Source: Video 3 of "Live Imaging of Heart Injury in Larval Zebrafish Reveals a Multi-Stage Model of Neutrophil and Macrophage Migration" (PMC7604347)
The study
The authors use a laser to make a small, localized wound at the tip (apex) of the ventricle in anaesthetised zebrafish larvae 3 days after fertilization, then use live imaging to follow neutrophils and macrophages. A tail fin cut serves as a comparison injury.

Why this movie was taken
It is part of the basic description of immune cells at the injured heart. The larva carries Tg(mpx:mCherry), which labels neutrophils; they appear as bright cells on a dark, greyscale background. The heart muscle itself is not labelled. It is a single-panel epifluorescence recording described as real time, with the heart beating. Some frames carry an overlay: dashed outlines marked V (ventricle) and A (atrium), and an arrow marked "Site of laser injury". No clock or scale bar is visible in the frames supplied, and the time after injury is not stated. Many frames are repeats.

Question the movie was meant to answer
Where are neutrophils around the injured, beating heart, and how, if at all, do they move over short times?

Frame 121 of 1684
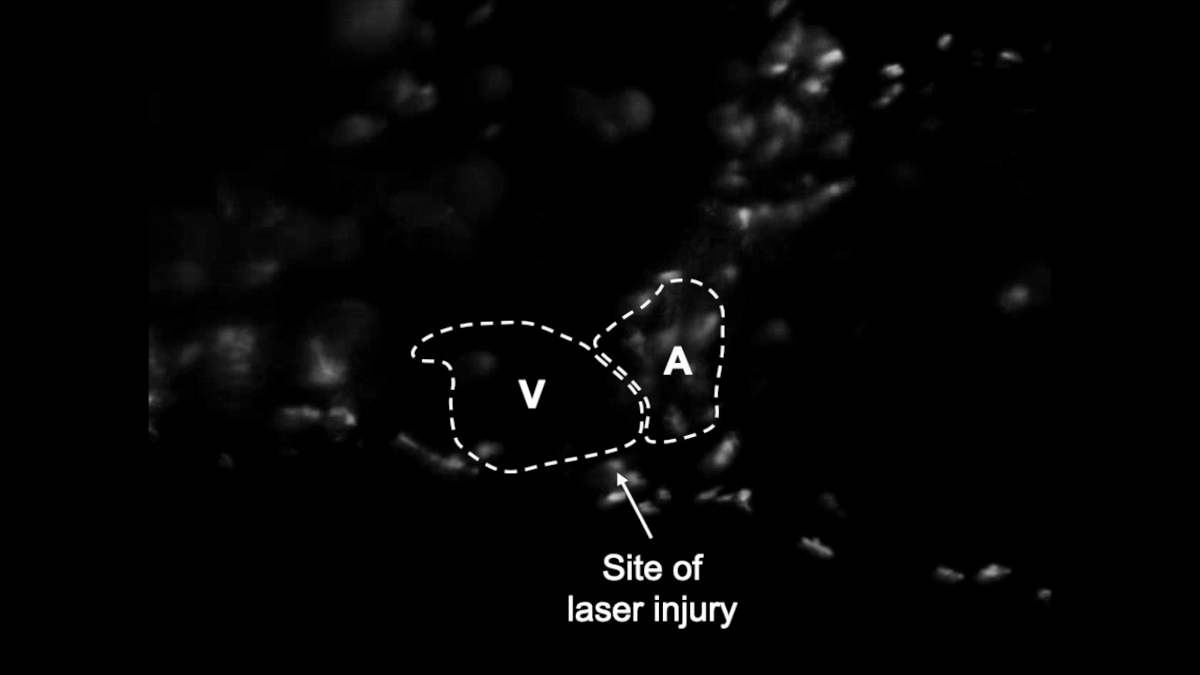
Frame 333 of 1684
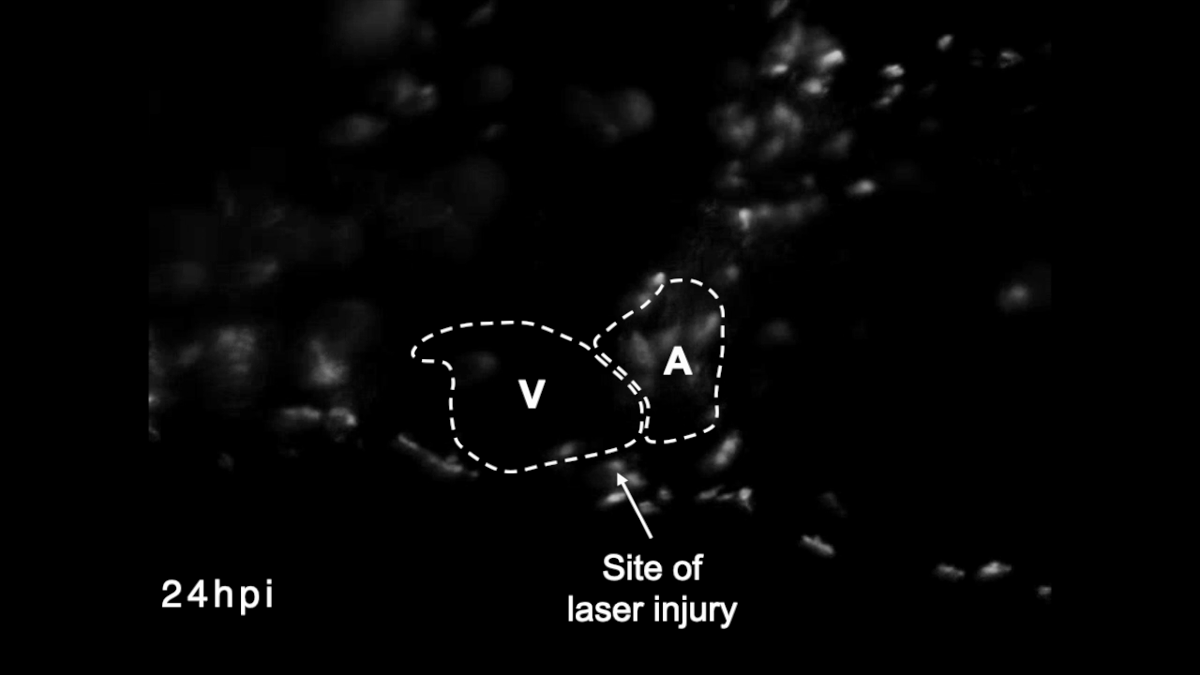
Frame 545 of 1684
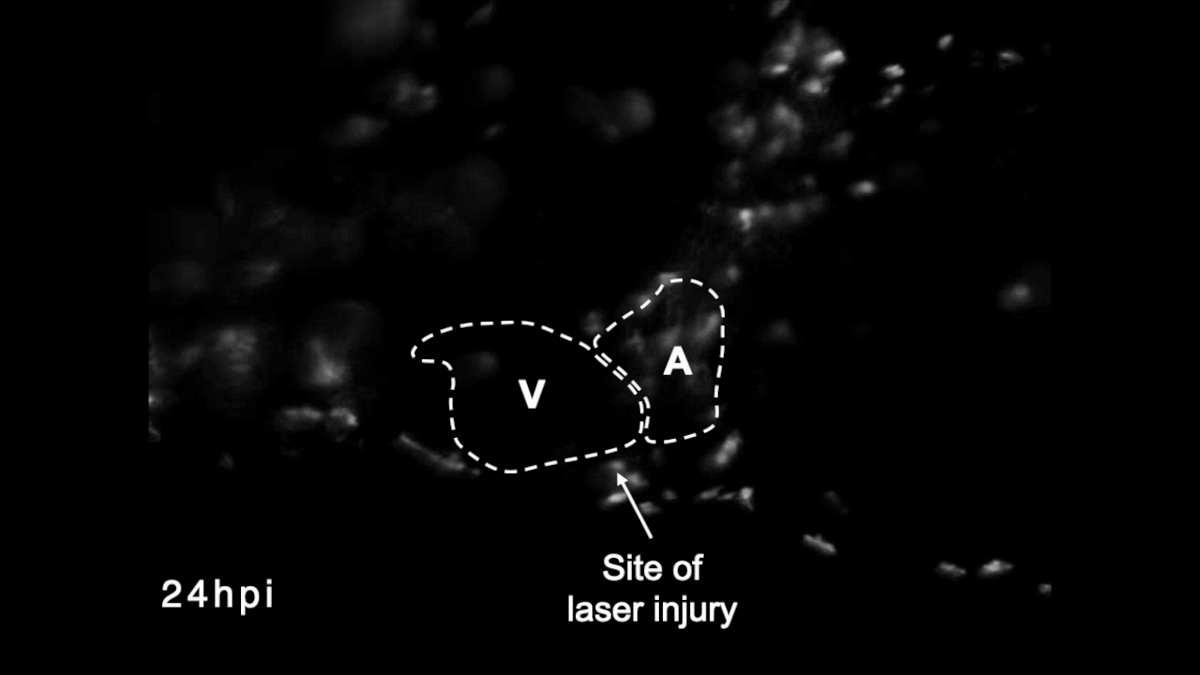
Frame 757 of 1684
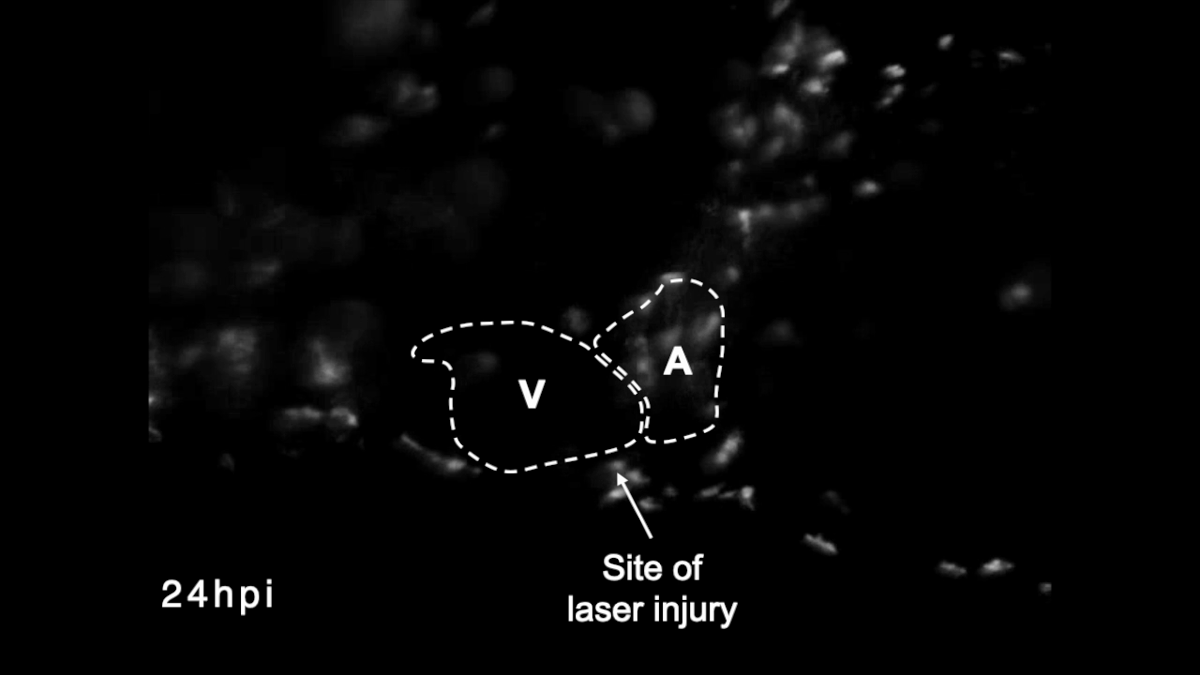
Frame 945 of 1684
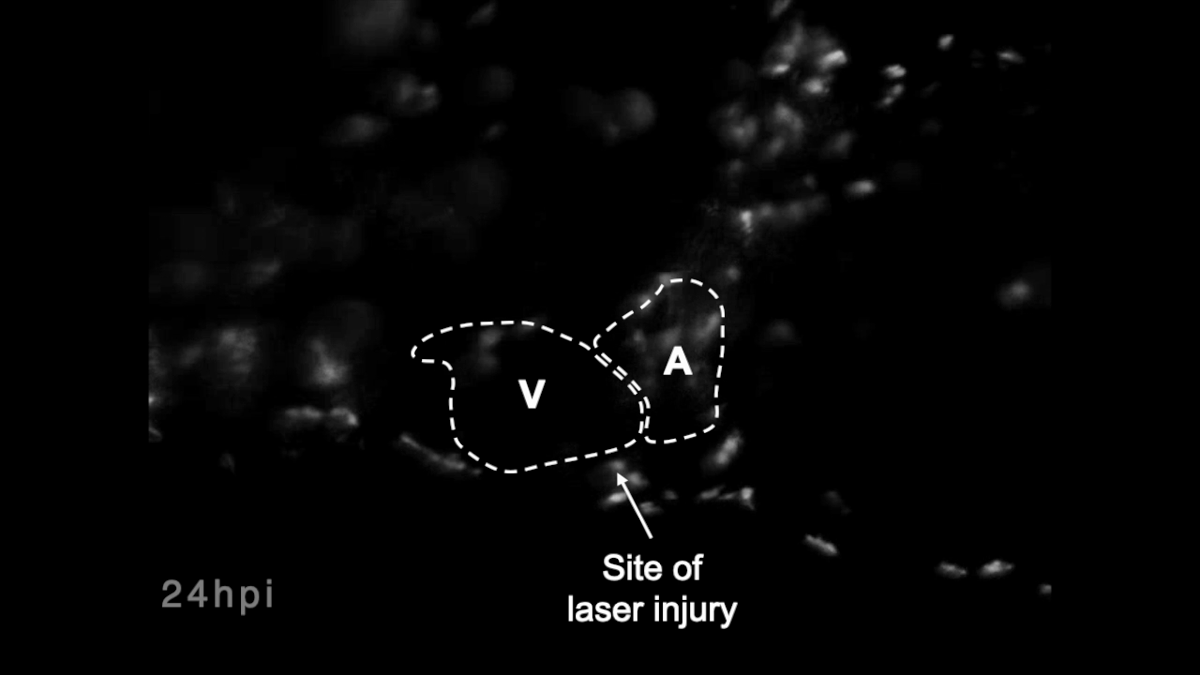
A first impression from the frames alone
Free neutrophils circulate one way around the beating ventricle, one lap in about seventy beats. Frames: every cell with net travel around the ventricle goes the same way. The cell near the wound end of the ventral margin around frame 333 has a counterpart at nearly the same place around frame 1489. After subtracting the held image at about 965-1069, that gap is close to seventy beats. Established: neutrophils crawl about ten micrometres a minute, far too slowly for this in real time. Inference: asymmetric wall motion turns the back-and-forth swing of each beat into a steady pericardial current that carries loose neutrophils. The authors' word 'migrating' would then describe transport, and the current would bring each loose neutrophil past the wound on every lap.

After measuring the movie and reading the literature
Beating heart sweeps loose neutrophils around itself
In one injured zebrafish larva, the three neutrophils seen to travel around the outside of the heart all went the same way, jumping forward and most of the way back with each heartbeat, and one lap took about 67-74 beats; the authors already report this as heartbeat-propelled cyclic migration.

The question is whether neutrophils circle the injured ventricle one way, and whether the heartbeat rather than crawling carries them. The decisive tests of cause (inert beads, a stopped heart, blocked motility, an uninjured real-time control) cannot be run on these files, so cause is inferred.

The motion is real. Using one background-subtracted image per beat and guided linking, 3 of 3 cells with sustained travel around the outside of the heart moved counterclockwise: 137 steps forward, 6 back, 4 zero. One neutrophil advances along the ventral margin to the wound, pauses, climbs the atrioventricular border, crosses the dorsal side, descends past the outflow end and returns. With the held image removed (frames 970-1069), the lap is 67.5-68.5 beats, or about 74 if two cells swapped identity where they merged. The first reader's 'about seventy' stands for one lap of one cell.

The motion is tied to the beat. On the ventral margin the cell jumps about 40-60 pixels and falls back to a net gain of about 8. Neutrophils on the ventricle crawl at about 4 um/min (Fig. 6G); under assumed scale and heart rate the drift is about a hundred times faster. Mainly passive, heartbeat-driven transport is the best explanation.

The evidence does not support one steady current that carries every loose neutrophil. A second cell nearly stalled on the dorsal side and was overtaken; the first lingered by the wound. Video 2, at 2 hours after injury, showed no orbiting cell although planted cells were detectable there. Depth, drag or adhesion must matter. Delivery of cells to the wound is untested.

The finding is not new. The source paper says neutrophils were 'cyclically migrating around the injured heart, being propelled forwards with each cardiac contraction' and cites this movie. Heartbeat-driven advection of free cells around the larval zebrafish heart is also known for proepicardial cells. What is added is a lap count, a direction, a step size and unequal speeds, from one larva. The one thing I did not find described is a cell resident at the atrial roof that leaves and drifts the common way; its old place goes dark and no second cell appears to have arrived. It is a single event, and release by flow is not separated from crawling off.

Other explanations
1. Active crawling as the main drive (under 5%): too fast and beat-locked.
2. Intermittent tethering or rolling on the heart or pericardial surface while pushed by the beat (about 35% as a contributor): supported by stalled cell 2 and the pause by the wound; not separable from slower fluid at another depth.
3. Cells inside the chambers (about 3%): tracked cells follow the outside of the outline over about 70 beats; a different cell seems to cross atrium, valve and ventricle within about three beats (continuity inferred).
4. Editing artefact (about 3%): there is one hold, but cells continue smoothly across it and step forward before and after.
5. Identity swap at the merge (about 15%): lap becomes about 74 instead of 68 beats; direction unchanged.

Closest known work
Nearest: PMC7604347 (source; passages, five figures and supplement opened): same cells, same cyclic movement propelled by each contraction. Left as new: lap count, direction, step size, unequal speeds, one possible release event.
PMC7754311 (passages opened): proepicardial cells 'are advected around the beating heart until they attach to the myocardium'; nearly the same motion, different cell.
PMC6633599 (passages opened): heartbeat generates a pericardial fluid flow that washes proepicardial cells into the cavity; different cell.
PMC4048602 (passages opened): free-floating tcf21+ cells and aggregates in the pericardial space; disputes that the flow is needed for proepicardium formation.
Peralta et al. 2013, Curr Biol (not opened; seen as a citation).
PMC13245898 (abstract only): neutrophil motility in adult hearts ex vivo; different.

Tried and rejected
First angular kymograph used a wrong ventricle centre and gave false reversals. Automatic linker jumped between cells on the left side; replaced by waypoint-guided linking. First beat finder merged beats where frames were dropped (30-frame gaps), so these intervals can hold two beats and per-beat steps there may be inflated; lap beats use the spectral period instead. Video 2 was first called inconclusive; planted cells showed the test could detect one. Frame rate unknown, so no absolute lap time is claimed.

